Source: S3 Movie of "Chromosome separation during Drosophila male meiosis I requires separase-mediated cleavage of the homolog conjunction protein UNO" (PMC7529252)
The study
Drosophila males make no crossovers, so their homologous chromosomes are held together as bivalents by another mechanism until meiosis I. The authors study a protein, UNO, in this context, partly by live imaging of spermatocytes.

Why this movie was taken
To follow UNO through meiosis I, including weak signals. A spermatocyte released from a dissected testis expresses His2Av-mRFP (magenta, chromatin) and UNO-EGFP (green), driven by bam-GAL4 in uno null mutants, so the tagged protein replaces the endogenous one. Each frame is a maximum projection of 37 planes 500 nm apart, taken about every 49 s with a 60x objective on a spinning disc confocal. The same sequence plays three times: first with green set to avoid saturating the brightest signal, then with green raised to reveal weak signals, then the raised green channel alone in grey. The printed clock (h:mm:ss) starts at 0:00:00 and reads 1:02:00 in the final frame. Scale bar 2 µm.

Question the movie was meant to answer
Where is UNO-EGFP relative to the chromatin, and does its location or intensity change as the cell goes through meiosis I?

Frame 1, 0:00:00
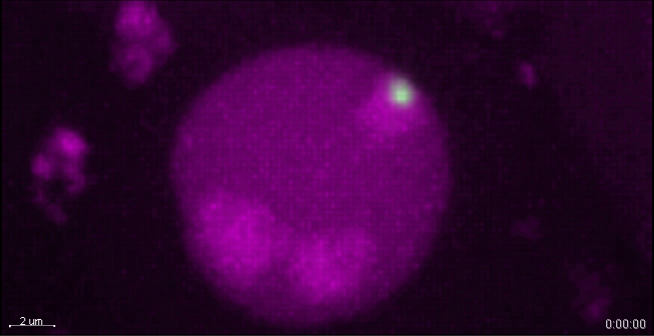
The system is a primary spermatocyte preparing for meiosis I. Drosophila males make neither crossovers nor a synaptonemal complex, yet each homologous pair must stay joined until spindle fibres pull the partners toward opposite poles, then let go at anaphase I. In earlier work, the proteins MNM and SNM were needed for this conjunction; both gather in one dense focus where X and Y pair, at the ribosomal DNA repeats, and in fainter, variable foci on the autosomes (PMC7529219). The experiment asks whether UNO sits where a linker should, and whether it stays there once homologs separate. Because UNO-EGFP is the only UNO expected here, its behaviour should reflect the working protein.

The cell is still in late prophase I. His2Av marks three diffuse chromatin territories against the periphery of a round nucleus about 12 µm across, as expected for the two large autosomal bivalents and the X-Y pair; the tiny fourth chromosomes are not resolved. Unbound His2Av fills the nucleoplasm up to a sharp border, so the nucleus still retains its contents, and condensation has barely begun. UNO is concentrated in one compact focus on the smallest-looking territory, probably the X-Y bivalent. At this low green setting, weaker autosomal UNO could be missed.

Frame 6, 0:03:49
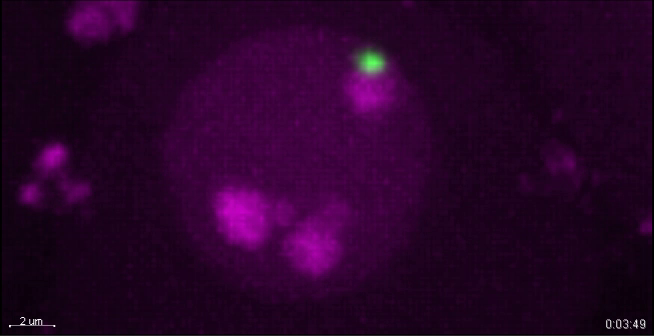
The spermatocyte is entering meiosis I: its bivalents condense and the nucleus stops holding its free histone. The three His2Av territories tighten gradually over the first three minutes into smaller, denser masses, drawing in from the nuclear edge. Nucleoplasmic His2Av fades slowly at first, then drops steeply in the last 46 seconds, leaving only a faint round outline. The likeliest cause is Cdk1 activity driving condensation and opening nuclear pores or the envelope, so that unbound His2Av escapes into the cytoplasm. A remnant border fits other work showing that fly spermatocytes keep membranes around the spindle region after the nucleus becomes permeable.

UNO stays in one compact focus as the free histone disperses, so it is probably bound to the bivalent. As the chromatin shrinks, the focus lies at the edge of the presumed X-Y mass, suggesting a restricted site such as the rDNA. Its purer signal partly reflects less overlapping His2Av, so it need not mean more UNO.

A small body beside one autosomal mass may be the fourth chromosomes.

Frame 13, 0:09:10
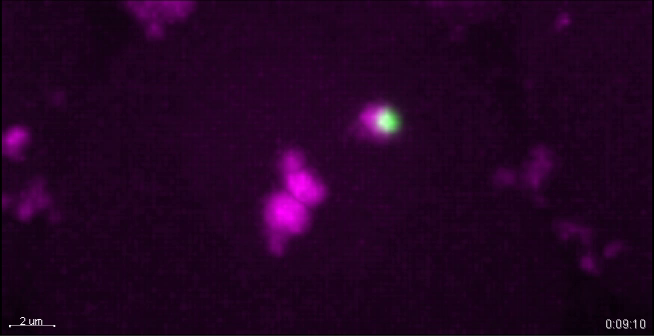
The spermatocyte moves into what looks like prometaphase I: its bivalents compact further and leave their separate places at the nuclear edge. The last histone-filled nuclear outline is lost by about 6 min. The two autosomal masses, side by side at 5:21, overlap by 6:07, then resolve by 8:24 into dense bodies divided by a thin cleft, and their shared axis keeps turning. The X-Y mass also draws inward. Spindle microtubules probably drive this by capturing kinetochores, though none are labelled and the projection hides depth. The fainter lobes at both ends of the autosomal group could be chromosome arms, pulled centromere regions or fourth chromosomes.

UNO stays a single compact focus on the X-Y bivalent as it swings round and shrinks, so it travels with the chromosomes rather than the nuclear envelope. Its overlap with His2Av at 9:10 follows clear separation 46 seconds earlier, so it probably reflects rotation. No homologs have visibly separated, and UNO shows no clear loss.

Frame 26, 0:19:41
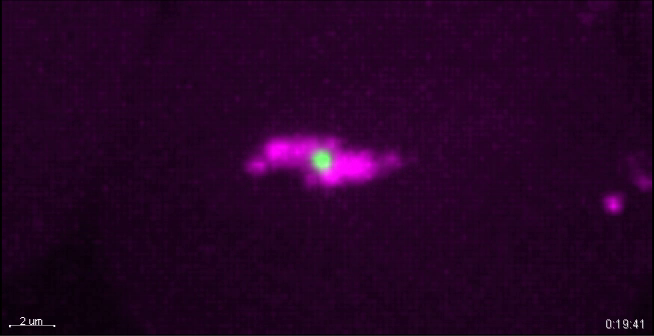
The spermatocyte gathers its bivalents into one group, probably nearing metaphase I, as spindle forces pull homologs toward opposite poles while linkages hold them together. The autosomal bivalents part by 9:59, so their earlier close contact was temporary. On one, two small lobes on the same side at 9:59-10:48 become tapered tips at opposite ends by 11:36 and stay there. This suggests bi-orientation and favours pulled centromere regions for these lobes, though fourth chromosomes remain possible. The other autosomal bivalent is slower: it swings crosswise at 13:13, then lengthens roughly parallel to the first by 15:39-16:27.

The X-Y bivalent moves in mainly between 10:48 and 14:02, and by 19:41 all three form a staggered group about 7 µm long. With spindle and kinetochores unlabelled, attachment and the spindle axis are inferred.

UNO remains one compact focus at this setting, travelling with the X-Y bivalent to the group's middle. Its changing overlap with His2Av probably reflects rotation and projection. It neither splits nor clearly weakens, fitting a linker still in place under tension, but position alone cannot prove that role. No anaphase separation is visible.

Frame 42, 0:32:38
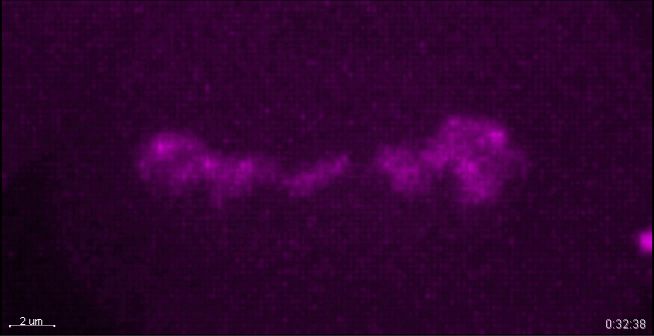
The spermatocyte enters anaphase I, and UNO's bright focus collapses as homologs begin to part. The bivalents first pack into a compact group 5-6 µm long, with UNO undiminished at 23:44. By 25:21 one outer chromatin mass has pulled clear to one side while the X-Y focus keeps about 95% of its signal from 49 s earlier. At 26:10 UNO is smeared along the spindle axis, and by 26:58 only faint traces remain, beside chromatin on both sides; the last fades by about 31 min at this low setting. So some chromatin, probably autosomal, moves before the X-Y site loses most of its UNO. In other spermatocytes, too, X-Y separates slightly later than the other bivalents (PMC6538143).

Such an abrupt loss after about 25 nearly stable minutes argues against bleaching. In other work separase is needed for homologs to part and UNO is its likely target (PMC7529219), so APC/C activation of separase is the probable trigger, though neither is visible here.

Chromatin spreads rapidly to about 13 µm by 27:47, then more slowly to 17 µm. A stretched central strand separates into pieces moving toward both sides, with a short segment still lagging at 32:38, perhaps trailing arms or late chromosomes. A tiny His2Av body runs ahead of the masses on one side at 26:10-27:47, probably a fourth chromosome. The polar masses grow broader and dimmer, suggesting telophase decondensation.

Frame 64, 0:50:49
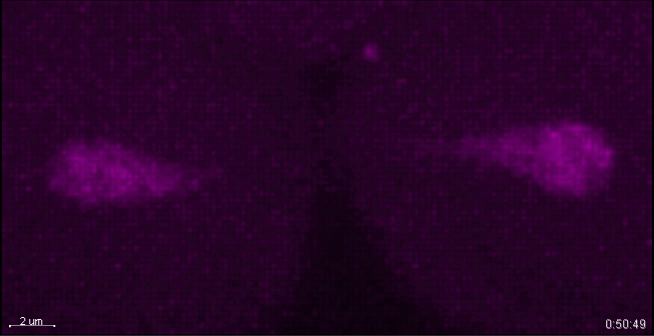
The spermatocyte completes segregation and begins dividing its cytoplasm. The lagging segment is gone by 34:15, probably absorbed into the nearer chromatin mass, leaving a clear gap without a visible bridge, so the homologs have let go. The total chromatin span grows steadily from about 17 to 25 µm, so the earlier slowing was a change of pace, not the end of separation. Anaphase B spindle elongation probably drives this, helped by cell stretching.

Each chromatin mass becomes smoother and more uniform, fitting telophase decondensation within a reforming nucleus. Tapered tails still point toward the midzone, perhaps trailing arms.

From about 40 min a dark wedge free of cytoplasmic background cuts in between the daughters, with a weaker notch opposite from about 42:32. By 49-51 min a thin dim seam joins the two. This is probably the cleavage furrow, constricted by an actomyosin ring; because the projection overlays the rounded daughters, this background cannot show how complete closure is.

UNO does not return to either daughter at this setting, consistent with its being needed only until homologs part.

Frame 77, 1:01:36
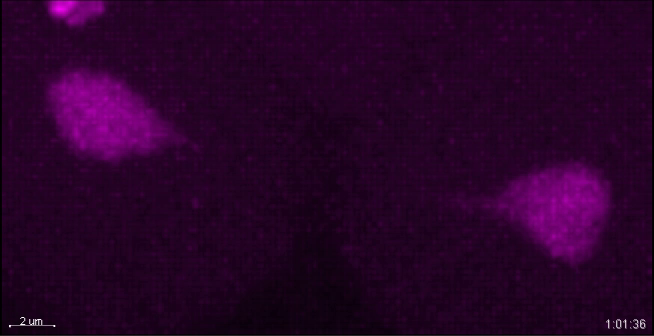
The two daughters now rebuild interphase-like nuclei, having largely finished moving their chromosomes apart. Chromatin separation levels off, with the masses about 19-20 µm apart centre to centre, so anaphase B elongation has probably ended. Their shared axis tilts, mostly between 54:08 and 56:38, likely because the daughters shift or rotate.

Each nucleus broadens from about 3 to nearly 4 µm as its midzone-facing tail shortens, mainly after 54:08, suggesting trailing arms are drawn into a rounding nucleus. His2Av over the nuclei becomes more even and about 45% brighter without a clear change in area, while the cytoplasmic His2Av background falls slightly. Bleaching cannot explain that; histone re-import through a resealed envelope probably contributes, though the envelope is unlabelled.

The dim seam between the daughters persists but grows less distinct as they tilt, so they probably overlap more in projection. The wedge's changing shape therefore does not show the furrow reopening, and this channel does not establish complete cytokinesis.

UNO stays undetectable at this setting, giving no sign of reloading once homologs have parted; weak signal remains untested.

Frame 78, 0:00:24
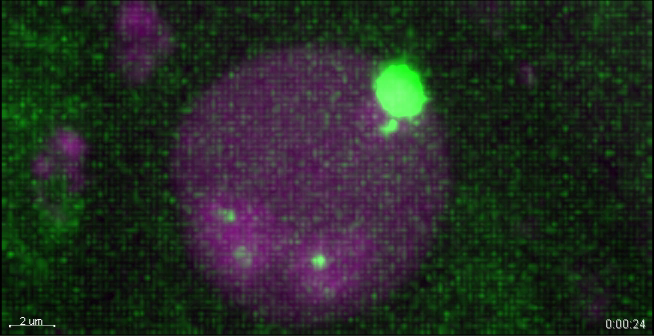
The sequence has restarted with UNO-EGFP amplified, so this is the same late-prophase spermatocyte, not a later stage. It now shows that UNO also occupies the autosomal bivalents: one territory carries two small foci, one fainter than the other, and the second carries one clear spot. These stand out above the granular background and lie within His2Av chromatin, so they are probably bound protein. The single focus at the low setting was only the brightest site.

UNO is far more abundant on the presumed X-Y bivalent, whose focus is saturated here and so looks bigger than it is. A small satellite beside it could be another part of the X-Y site or the fourth chromosomes.

This uneven loading resembles MNM and SNM, strong at the sex-chromosome pairing site and weak on autosomes (PMC7529219). A few restricted sites per autosomal bivalent would suit a linker, though position alone cannot prove linkage. The next test is whether these weak foci also vanish at anaphase I.

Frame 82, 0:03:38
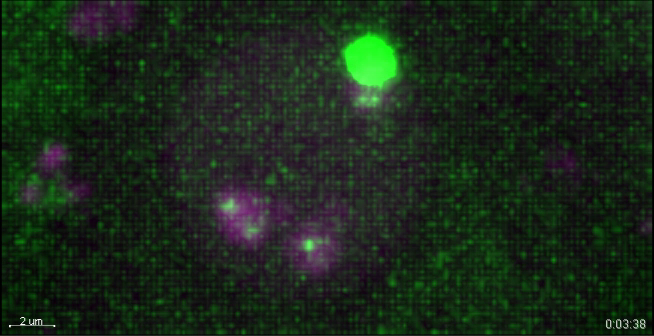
The weak autosomal UNO stays on its chromosomes as the spermatocyte enters meiosis I, so it behaves as bound protein rather than a nuclear pool trapped by the envelope. Nucleoplasmic His2Av again fades slowly, then falls steeply between 2:49 and 3:38, yet UNO foci remain on both autosomal bivalents.

On one bivalent, the two foci move from about 2 µm to 1.4 µm apart as the His2Av territory tightens, suggesting that condensation draws separate UNO sites together. One of these foci and the single spot on the other bivalent briefly look double, but at this signal level that does not establish splitting or new loading.

The presumed X-Y focus remains saturated, so modest changes in its UNO content would be hidden. By 3:38 its satellite resolves into weak spots on a His2Av patch beside the main focus. These are probably further UNO sites on X-Y chromatin, though the fourth chromosomes remain possible. UNO thus persists at strong and weak sites while homologs must stay joined.

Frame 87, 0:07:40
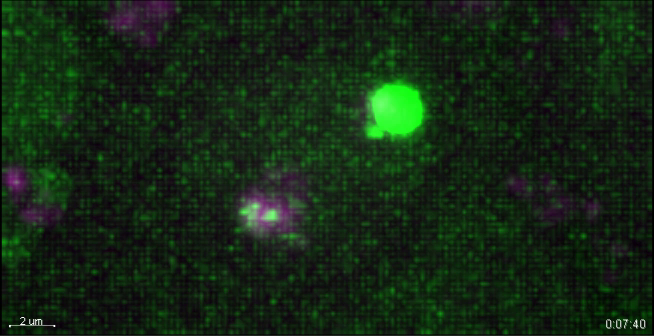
UNO stays on the autosomal bivalents as the spermatocyte moves from nuclear opening into early prometaphase I, so its weak sites, like the strong X-Y one, withstand condensation and chromosome movement. The two autosomal His2Av masses, about 4 µm apart centre to centre at 3:38, draw together and overlap in projection by 6:03. One bivalent's two UNO foci close to about 1 µm by 4:26 and merge into a short patch by 5:15, while the other's spot remains distinct until 6:03. The several spots in the overlapped group at 7:40 can no longer be assigned to either bivalent, so they need not mean new loading.

The X-Y bivalent turns and shifts, mostly between 4:26 and 5:15, probably as spindle microtubules begin to engage. Its weak satellite spots condense into one focus, are hidden at 6:03, and reappear as a brighter knob closer to the main focus. Compaction could concentrate UNO there, though glare from the saturated focus may add brightness. Staying near the main focus fits an X-Y site, but a neighbouring fourth-chromosome bivalent is equally possible; those carry the related linker MNM in other work (PMC9359577).

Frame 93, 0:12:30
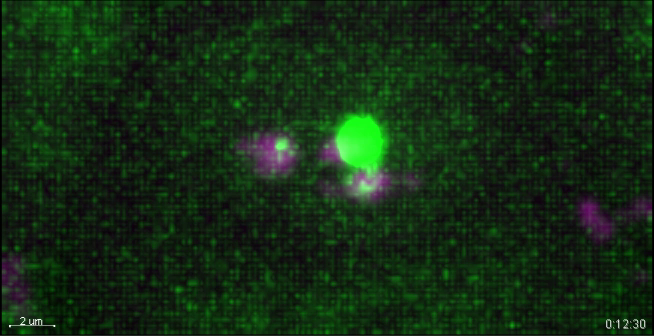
UNO stays on both autosomal bivalents as they separate and one starts to stretch, placing it where a linker under spindle tension should be. The two masses part abruptly between 9:17 and 10:05, going from about 1.5 to 2.5 µm apart centre to centre, then to about 3 µm by 10:54, so UNO can again be assigned: one carries a compact focus, the other a weaker patch of small spots. This matches the single spot and merged pair seen earlier, though identities were not traceable through the overlap.

The bivalent with the patch shows two His2Av tips at 10:05, which lie at opposite ends by 12:30, about 4 µm apart. UNO stays in its body, with none clear at the tips. If these are centromere regions pulled by opposite poles, UNO lies between them.

The X-Y bivalent and this autosome come to within about 2 µm in projection. The small UNO satellite near the X-Y stands apart at 8:28, then comes and goes beside the saturated focus, through rotation or because it lies on a separate small bivalent. Neither weak nor strong UNO is visibly lost.

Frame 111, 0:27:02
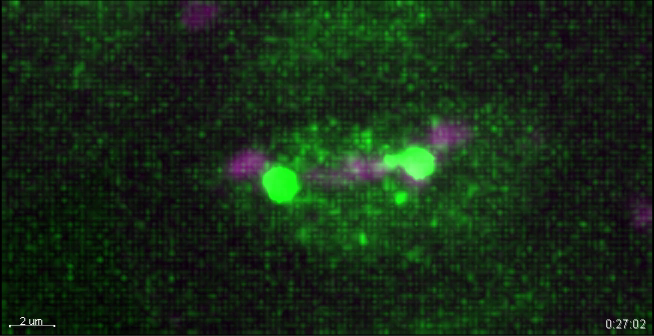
The spermatocyte holds UNO on its bivalents through metaphase I, then at anaphase I splits the strong X-Y focus between the two sides while much UNO leaves the chromosomes. The bivalents gather around 14:56, and weak UNO foci flank the saturated X-Y focus at 19:46, at least one until 24:37.

A small UNO spot stands beyond the end of the chromatin group at 18:10-18:58. By 20:35 a spot lies over that end. At 25:25-26:13 a spot moves 2-4 µm ahead of the nearest large mass, within about 0.5 µm of a tiny His2Av body heading poleward, and it dims within 49 s. This is probably a fourth chromosome, whose bivalent carries the related linker MNM in other work (PMC9359577).

At 25:25 chromatin on one side has pulled clear while the X-Y focus is still whole; the focus lengthens at 26:13 and is two foci about 6 µm apart by 27:02, each beside an outer His2Av mass and probably on X and Y. Separation therefore does not require removal of all UNO; cutting the molecules that bridge homologs could suffice.

A UNO haze with small spots, some off chromatin, rises from 26:13 and fills the region between and around the masses by 27:02, while no clear autosomal focus remains. Released or cleaved UNO held by the spindle envelope would explain this, and fits separase: in a companion recording with separase depleted, the X-Y focus persists undivided.

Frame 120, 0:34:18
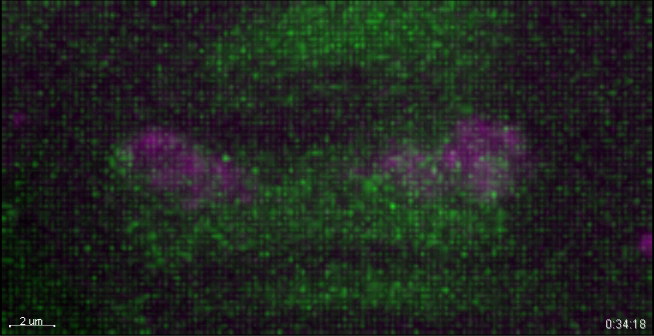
Anaphase I clears the remaining UNO from the separated sex chromosomes within minutes. One focus has already broken into weak spots by 28:39 and is gone by 30:16. Its partner shrinks, dims by 30:16 and leaves only a trace at 31:52. Even amplified, no distinct UNO focus remains on chromatin at 34:18, so the residue noted at 27:02 is only a short-lived stage of removal. The mismatch suggests X and Y retained unequal amounts, though saturation hid the starting levels. The lasting focus moves to the poleward edge of its chromatin, as expected for a site near a centromere; X rDNA lies close to one.

UNO haze fills a spindle-shaped region between the poles, most clearly from 28:39 to 30:16, then fades to near the surrounding cytoplasm. Released UNO was probably held by spindle membranes, then degraded or dispersed; bleaching may contribute.

Chromatin meanwhile spreads from about 11 to 18 µm. The central strand parts and joins the two masses, leaving a gap by 34:18, so homologs finish separating as the last bound UNO disappears.

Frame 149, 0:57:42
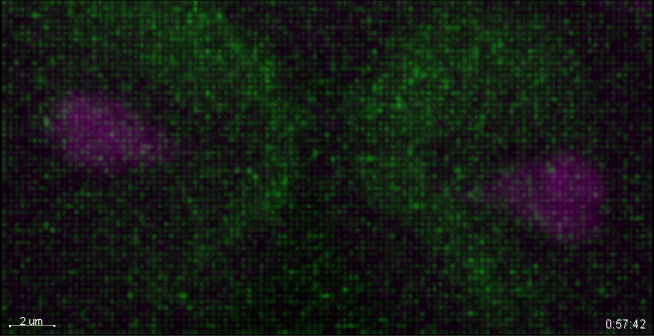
The dividing cell keeps its chromatin free of UNO foci through late anaphase and into telophase, so the amplified channel now settles the test left open earlier: the daughters do not visibly reload even weak UNO foci. Isolated specks come and go at noise level. A faint diffuse signal overlying the chromatin until about 42 min is largely gone by 49:38, suggesting that leftover soluble UNO disperses or is degraded, with bleaching a possible contributor. A linker used only until homologs separate would behave this way, as the second division separates sister chromatids instead.

The cytoplasmic background, perhaps free UNO plus autofluorescence, also outlines cytokinesis. Clefts indent from both sides by 42:22-46:24, and by 49:38 a dim gap runs between two rounded daughter borders and persists, so the furrow has ingressed and stays ingressed, though a narrow connection could remain; fly male germ cells normally keep ring canals.

Chromatin centres move from about 12 to 20 µm apart, mostly before 50 min, before the nuclei round up.

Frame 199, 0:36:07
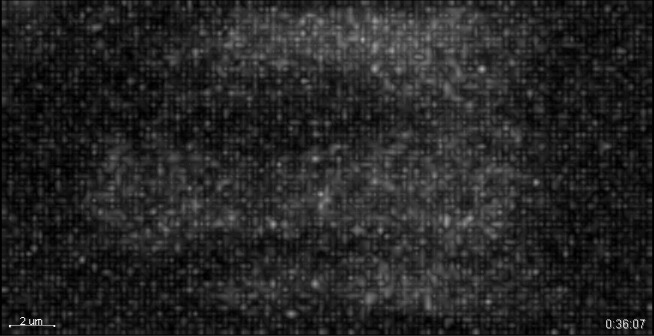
UNO alone, in a replay of the same cell, shows the linker-like protein going from chromosome-bound to soluble and then to nearly gone from the spindle region. At 2:08 almost all of it sits in the saturated X-Y focus with its satellite and three weak autosomal spots. The nucleoplasm shows no clear enrichment, so the haze filling the spindle region at 29:39 is unlikely to be a pool that was already free. It appears as bound UNO drops, which favours release or cleavage from chromosomes.

At 29:39 one compact focus remains just beyond one end of the haze, while the opposite end holds only a dimmer, fragmented patch, confirming unequal residues.

By 36:07 no distinct chromosomal focus remains and the haze is back to its level before anaphase. Dark zones, probably spindle membranes and mitochondria, still flank it. As the haze fades it also stretches over a lengthening spindle, and the outer cytoplasm on one flank brightens by about 15%, while the total signal in the field falls by only about a tenth. So dilution and leakage into the cytoplasm probably explain part of the fading; degradation and bleaching may add to it, but the frames do not single out degradation.

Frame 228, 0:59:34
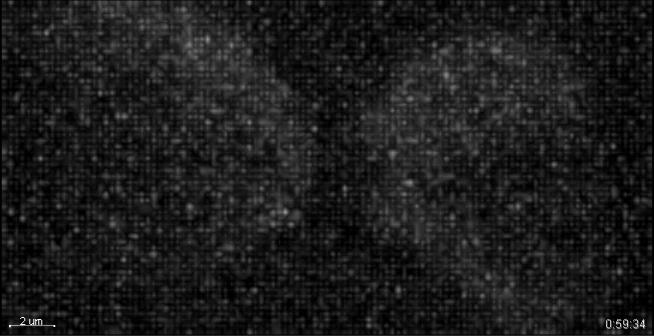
The dividing cell pinches into two daughters while UNO stays off their chromosomes. Clefts indent from both sides by 40:10, narrow the waist to about 5.5 µm by 43:24 and 2.5 µm by 45:49, and leave a dim gap by about 48 min that is 2-3 µm wide by 55:32 and persists. Because a maximum projection would show bright cytoplasm in any plane, the gap means little cytoplasm still spans it, although a thin ring canal could be lost in noise. An actomyosin ring probably drives the constriction, with the daughters then rounding.

The last spindle-region haze becomes indistinguishable from cytoplasm, and no lasting focus appears in either daughter. The rebuilding nuclei show no UNO enrichment either, so little importable UNO probably remains. The surrounding cytoplasm also fades, but slowly over some 20 minutes, consistent with bleaching. Bound UNO fell within minutes at anaphase I, so active removal from chromosomes remains the better explanation for that.

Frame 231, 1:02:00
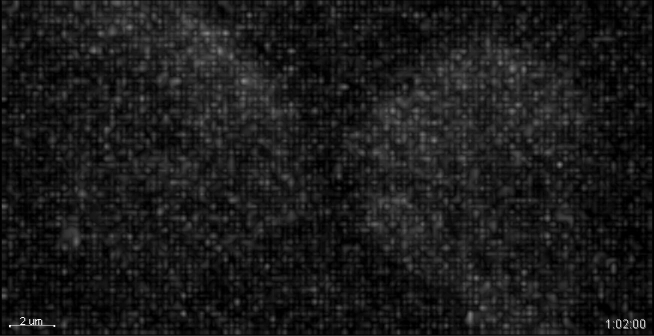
The two daughters end the recording still without clear UNO on their chromosomes, so release from chromatin at anaphase I is not followed by visible reloading over the remaining half hour. Their cytoplasm stays at the same faint level, with no nuclear enrichment, and a dark gap of roughly 2 µm still divides their rounded borders, as expected late in cytokinesis, though a thin ring canal could be missed.

One daughter shows a weak patch under 1 µm across from 1:00:23 onward, which drifts slightly and dims. It is far weaker than the prophase X-Y focus and lies about 4 µm outside this daughter's chromatin, judging by the His2Av image of the same moments shown earlier, so it is not reloading; a vesicle, autofluorescent granule or small UNO remnant would fit.

Overall, UNO marks bivalents strongly at the presumed X-Y site and weakly on autosomes until homologs part. That timing fits a linker removed at anaphase I. In other work, UNO made uncleavable by separase neither disappears rapidly nor lets homologs separate (PMC9767379), which supplies the causal test this recording cannot.

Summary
Male fly homologs lack crossovers, so other linkers must hold each bivalent together until anaphase I. In late prophase (0:00), UNO forms one strong focus on the presumed X-Y bivalent and a few weak autosomal foci. Free His2Av disperses from the nucleus, fastest around 3 min, as the bivalents condense, yet UNO stays bound. The bivalents then move, probably pulled by spindle microtubules; one autosome stretches by about 12 min, with UNO in its body. They form one group by about 15-20 min. The first chromatin pulls clear by about 25:21, while the X-Y focus is still bright.

UNO then drops abruptly between about 25:21 and 27 min. Residual foci accompany both separating sides at 27:02, haze fills the spindle region, and distinct chromosomal foci are gone by 34:18. This fits APC/C-triggered separase freeing homologs, though neither is visible; in other work, uncleavable UNO blocks both its own disappearance and homolog separation (PMC9767379). Chromatin spreads to about 25 µm by 50:49, nuclei round up, and clefts from about 40 min leave a gap by about 48 min. UNO does not visibly reload.

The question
The movie answers this clearly for location and timing in this cell. UNO overlaps or adjoins chromatin, strongly at one presumed X-Y site (0:00:00, low setting) and weakly at a few autosomal spots (0:03:38, raised setting). It stays there through condensation and metaphase I, then falls sharply at anaphase I: no focus is visible at 0:32:38 at low setting, and no distinct chromosomal focus at 0:34:18 even amplified. The grey replay shows no return to chromosome-like foci through 1:02:00.

The answer is partial for smaller changes, because saturation hides them at the X-Y site in the amplified passes and crowding hides autosomal loss. Chromosome identities are inferred, and this movie alone does not test linkage or cleavage.

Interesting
1. UNO haze fills the spindle region as bound UNO drops (26:13-30:16), then fades by about 36 min while the outer cytoplasm on one flank brightens slightly. Released UNO may be held by the spindle envelope, then diluted, leaked or degraded. Confidence: high for the haze, moderate for its origin, low for its fate. Test: membrane marker, photoconvertible UNO and proteasome inhibition.

2. Residual UNO is unequal: one side's focus fragments by 28:39, while the other lasts until about 31:52. X and Y may retain different amounts, perhaps reflecting rDNA content or uneven release. Confidence: moderate that they differ, low on cause; this is one cell. Test: label X and Y, image many cells without saturation, and vary rDNA.

3. Weak UNO occupies few spots rather than coating chromatin. On one autosome it lies between stretched tips at 12:30, and at 25:25-26:13 one spot runs ahead of the large masses beside a tiny His2Av body, probably a fourth chromosome. These may be local linkage sites. Confidence: high for discrete spots, moderate for the fourth chromosome, low for function. Test: map them with DNA FISH and centromere markers, and compare MNM, SNM and *uno* mutants.

